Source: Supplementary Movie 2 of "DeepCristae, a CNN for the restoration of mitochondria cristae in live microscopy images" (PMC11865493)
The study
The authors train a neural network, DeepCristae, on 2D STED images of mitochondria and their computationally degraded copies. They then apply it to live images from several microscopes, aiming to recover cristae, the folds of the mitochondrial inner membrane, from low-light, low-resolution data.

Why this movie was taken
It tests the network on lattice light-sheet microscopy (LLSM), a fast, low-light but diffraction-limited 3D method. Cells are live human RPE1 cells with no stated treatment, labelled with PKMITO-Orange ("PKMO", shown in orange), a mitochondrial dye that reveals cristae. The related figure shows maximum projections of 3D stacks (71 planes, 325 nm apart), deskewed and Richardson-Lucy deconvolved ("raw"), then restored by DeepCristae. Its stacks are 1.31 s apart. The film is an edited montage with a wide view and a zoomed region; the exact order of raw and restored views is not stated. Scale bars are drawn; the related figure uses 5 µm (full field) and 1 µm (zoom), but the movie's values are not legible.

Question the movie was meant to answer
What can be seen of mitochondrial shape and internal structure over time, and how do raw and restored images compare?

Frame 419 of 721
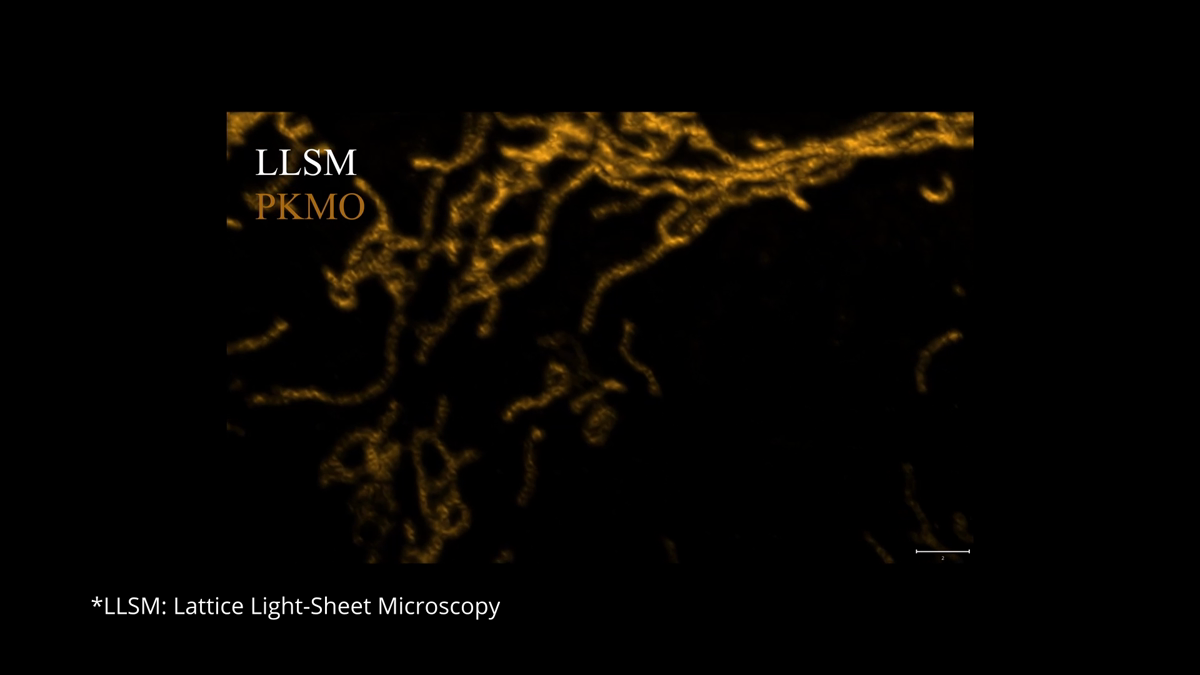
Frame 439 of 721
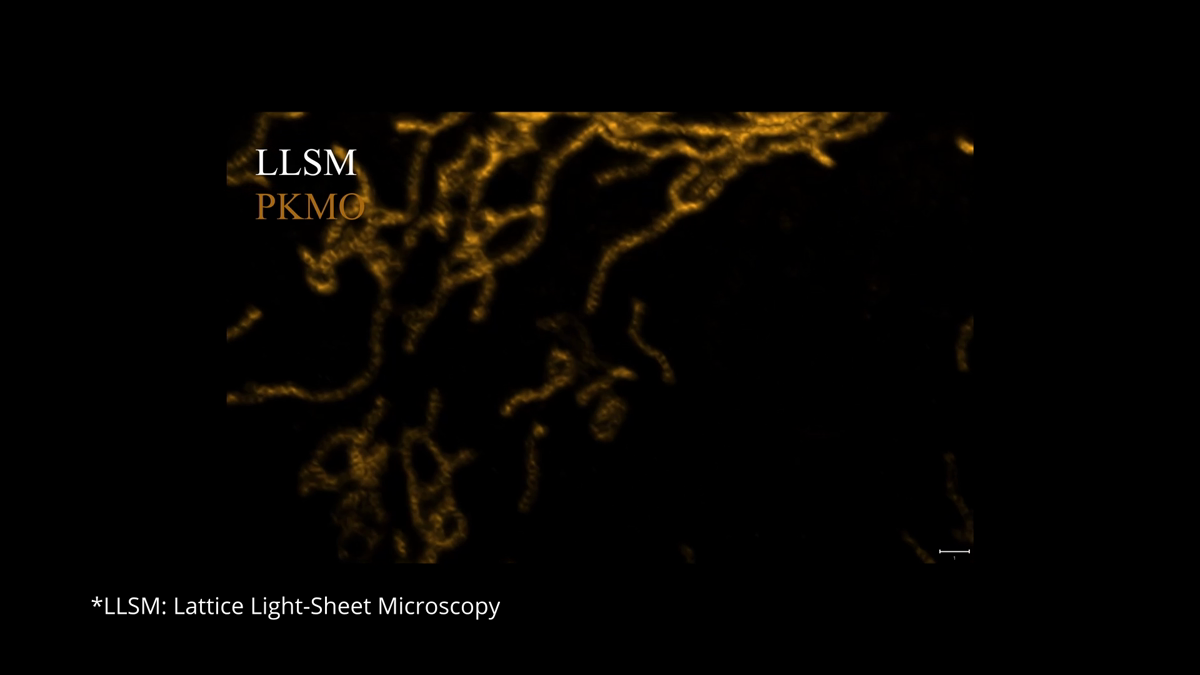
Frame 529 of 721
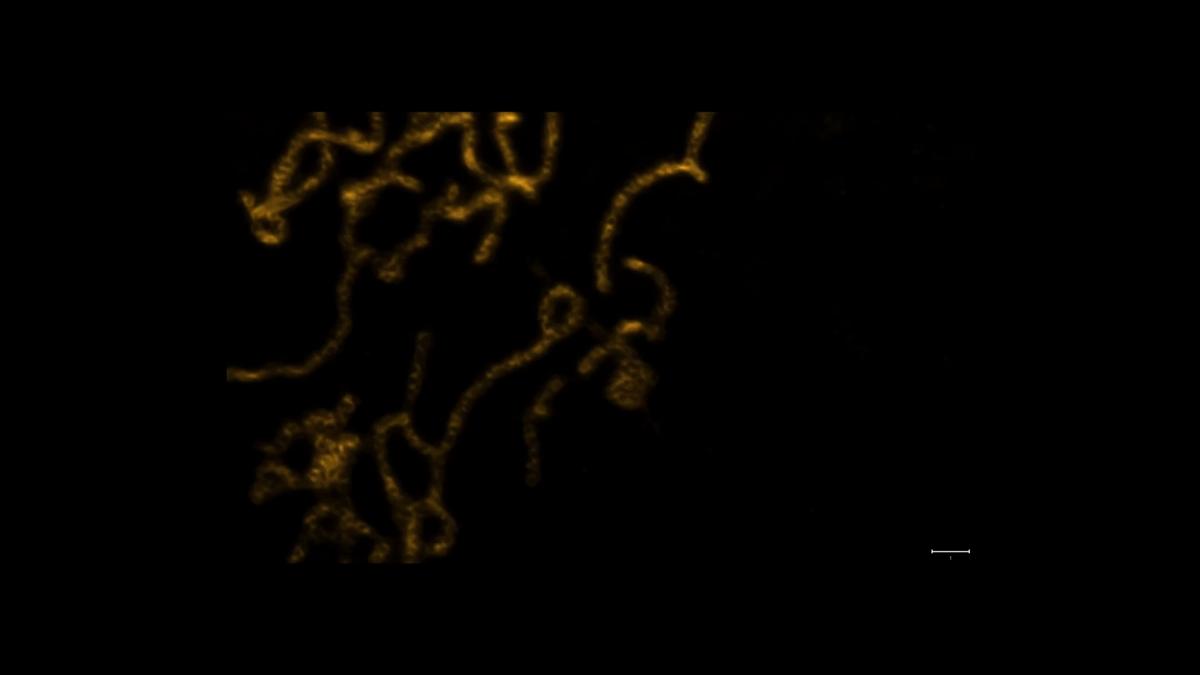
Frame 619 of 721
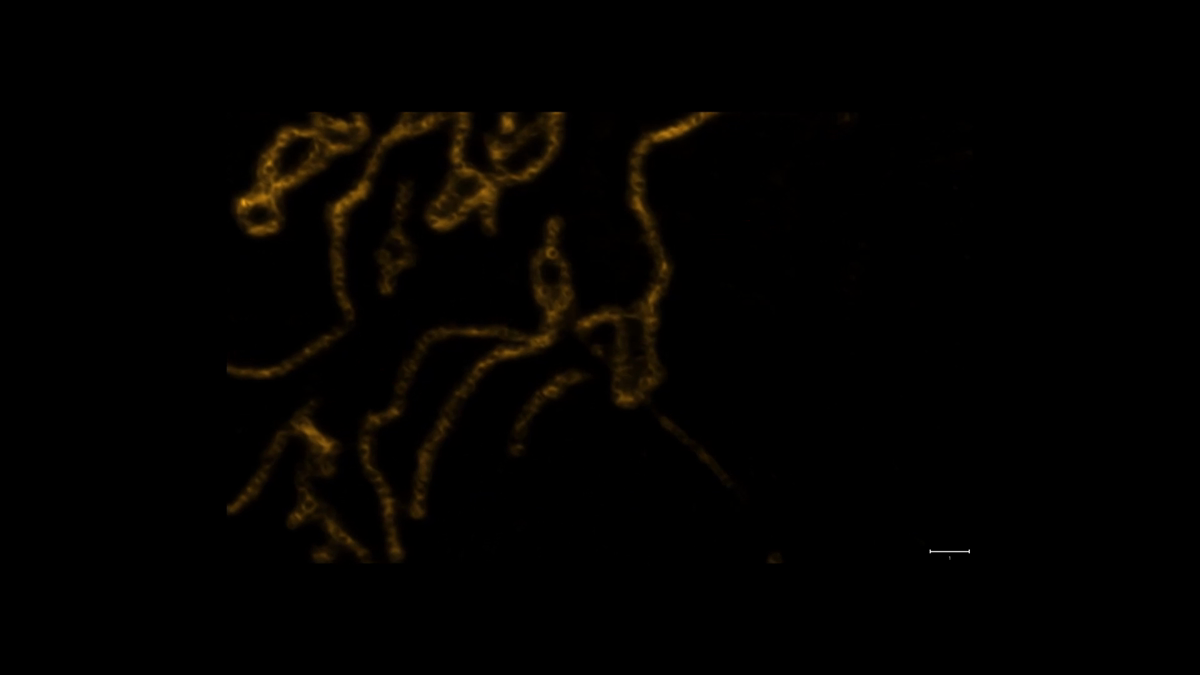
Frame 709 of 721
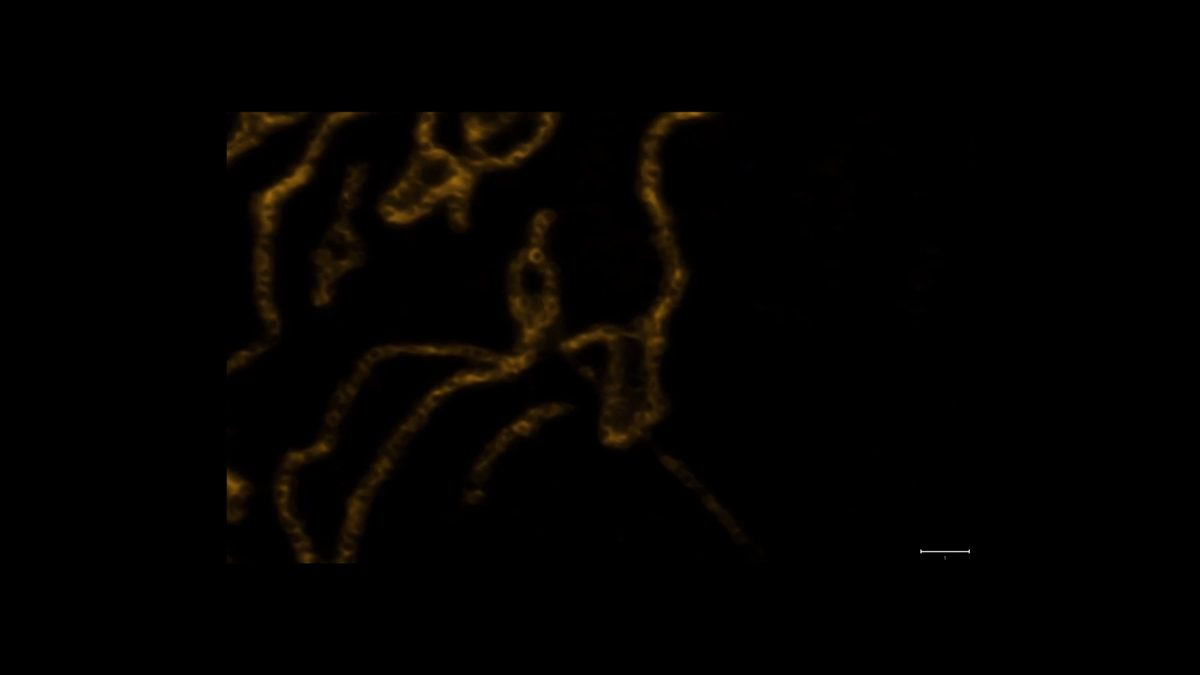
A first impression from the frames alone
New connections form before an old bridge is cut, so the network swaps its wiring without fragmenting. Frames: the tail of the loop-ended mitochondrion joins the lower mesh by 529. The upright arm then bends over to reach the loop's neck by 556-577, and the bridge below parts by 597. Two tubules still run to the loop's neck, one with a freed lower end and one still leading to the mesh. The authors mark only the fission. The order, two joins and then one cut, keeps the mitochondrion connected throughout. Known: in other cells fission and fusion machineries can gather at the same ER contact nodes [PMC9725753]. Inference: the later cut may be triggered by the new junction or by tension in the newly closed circuit, rather than being independent. One instance cannot show coupling.

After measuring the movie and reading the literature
Mitochondrial tubules appear to join, then one parts
In one living human cell, two mitochondrial tubules appear to join neighbours about 105 and 60 seconds before a nearby bridge parts, but links form and break so often around them that nothing shows one event caused the other.

At the thin edge of this human cell, a loop-ended mitochondrion lies beside a small mesh of mitochondrial tubules. The first reader saw two new links form and then an old bridge part. That order is present in one sequence in one cell, but it is incomplete, and the proposed cause is untested. No test of matrix mixing, depth, ER or fission protein can be run on this film.

First, the mesh moves, rather than the loop's tail. A stub shoots out by about 1.4 um in one viewed step and meets the nearly still tail between frames 519 and 521. The measured link goes from zero to non-zero there and stays. Second, another sprout grows upright, bends, and touches the loop's neck by 551. Third, the bridge at the authors' fission arrow is gone from 589. Timed against Fig. 7f, the cut follows the joins by about 105 and 60 s.

The claim that the network stays connected throughout is not shown. A process extends past the neck after contact, so the arm could be crossing it. In its favour, the contact lasts until the series ends and looks like a Y. When I masked the arm in the final view, a loop-to-mesh link remained, so this test could not say which route carries it. Partings were also omitted: the right mesh tubule's lower attachment fades before the bridge is cut and weakly returns, and the neck leaves its right-hand neighbour near the time of the cut.

Links change often here. An automatic count gives roughly 7-14 joins and as many partings in about 132 s, with threshold noise included. Some join in the minute before any cut is therefore expected by chance. Movie 1 also shows an apparent rejoining before a parting, but it ends in separate pieces; Movie 4's marked fission shows no prior join. Tension remains possible, since the cut lies near the arm's root.

The paper calls such events well known, and its figure covers the neighbouring filament and loop and ends before this cut. The nearest opened study, PMC3359327, already counts fusion followed by fission; tip-to-side moves are modelled in PMC3486901 and light-sheet network tracking exists in PMC10184899. What remains is one well-resolved example of ordinary rewiring. A useful test would ask, in 3D and over many cells, whether cuts fall on redundant links more often than chance allows.

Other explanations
1. The arm crosses or lies alongside the neck without fusing (about 45%; can coexist with independent remodelling). For: a process sticks out beyond the neck at 551-565; brightening is temporary; maximum projection. Against: link in all 26 sampled frames 551-601, about 80 s; Y shape in the final view; a pure maximum projection should not brighten where widely separated planes overlap, though exact rendering is unknown.
2. The new circuit or tension triggers the cut (about 5%). For: order and position. Against: about a minute's delay, high local event rate, another attachment nearly lost first, one sequence, no force, Drp1 or ER signal.
3. Join 1 is docking without matrix mixing (about 25%). For: the dye cannot show mixing. Against: linked in all 41 sampled frames 521-601, about 125 s.
4. Restoration invents links or gaps (under 10% for the main events). For: texture varies between frames and there is no raw time series of these exact sites. Against: links switch once and stay; Fig. 7f raw panels agree with restored shapes next door.
5. A dim bridge survives unseen (under 10%). Link is 0 in 7 of 7 sampled frames from 589.

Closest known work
Nearest: PMC3359327 (opened by passages). In HeLa cells and mouse fibroblasts, successive fusion-fission pairs are counted; in HeLa, fusion then fission 0.24 and fission then fusion 0.41 of pairs. Same: a join followed by a cut. Differs: counted between separate mitochondria, at 15-20 s sampling. Left as new here: only one example, at about 3 s viewed steps, of apparent links around a possible circuit within a network.
PMC3486901 (opened by passages): tip-to-side fusion and fission as basic network moves; warns that overlay creates false branches. Differs: model, no event order.
PMC10184899 (opened by passages): 4D light-sheet tracking of network fission and fusion at 3.2 s per volume; event sites move nearly twice as fast as random sites. Differs: no make-before-break claim in the passages read.
PMC9725753 (opened by passages): fission and fusion machineries meet at the same ER nodes. Differs: here join and cut are at separate places.
PMC7478960 (abstract only): KIF5B-driven tubulation, which the fast sprout resembles.

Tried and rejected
Whole-region thresholded connectivity broke up on the striped cristae texture and missed links plain by eye; discarded and replaced by local bottleneck intensity, which recovers visible joins and gaps. Scale bars were not recovered from pixels; scale came from Fig. 7f by eye. The masking test meant to show that the arm alone keeps the loop connected was inconclusive: the link survives masking. The automatic event count depends on threshold and smoothing, so it serves only as a rough rate. My earlier statement that no other movie shows a join before a cut was wrong on finer sampling of Movie 1 and is corrected.

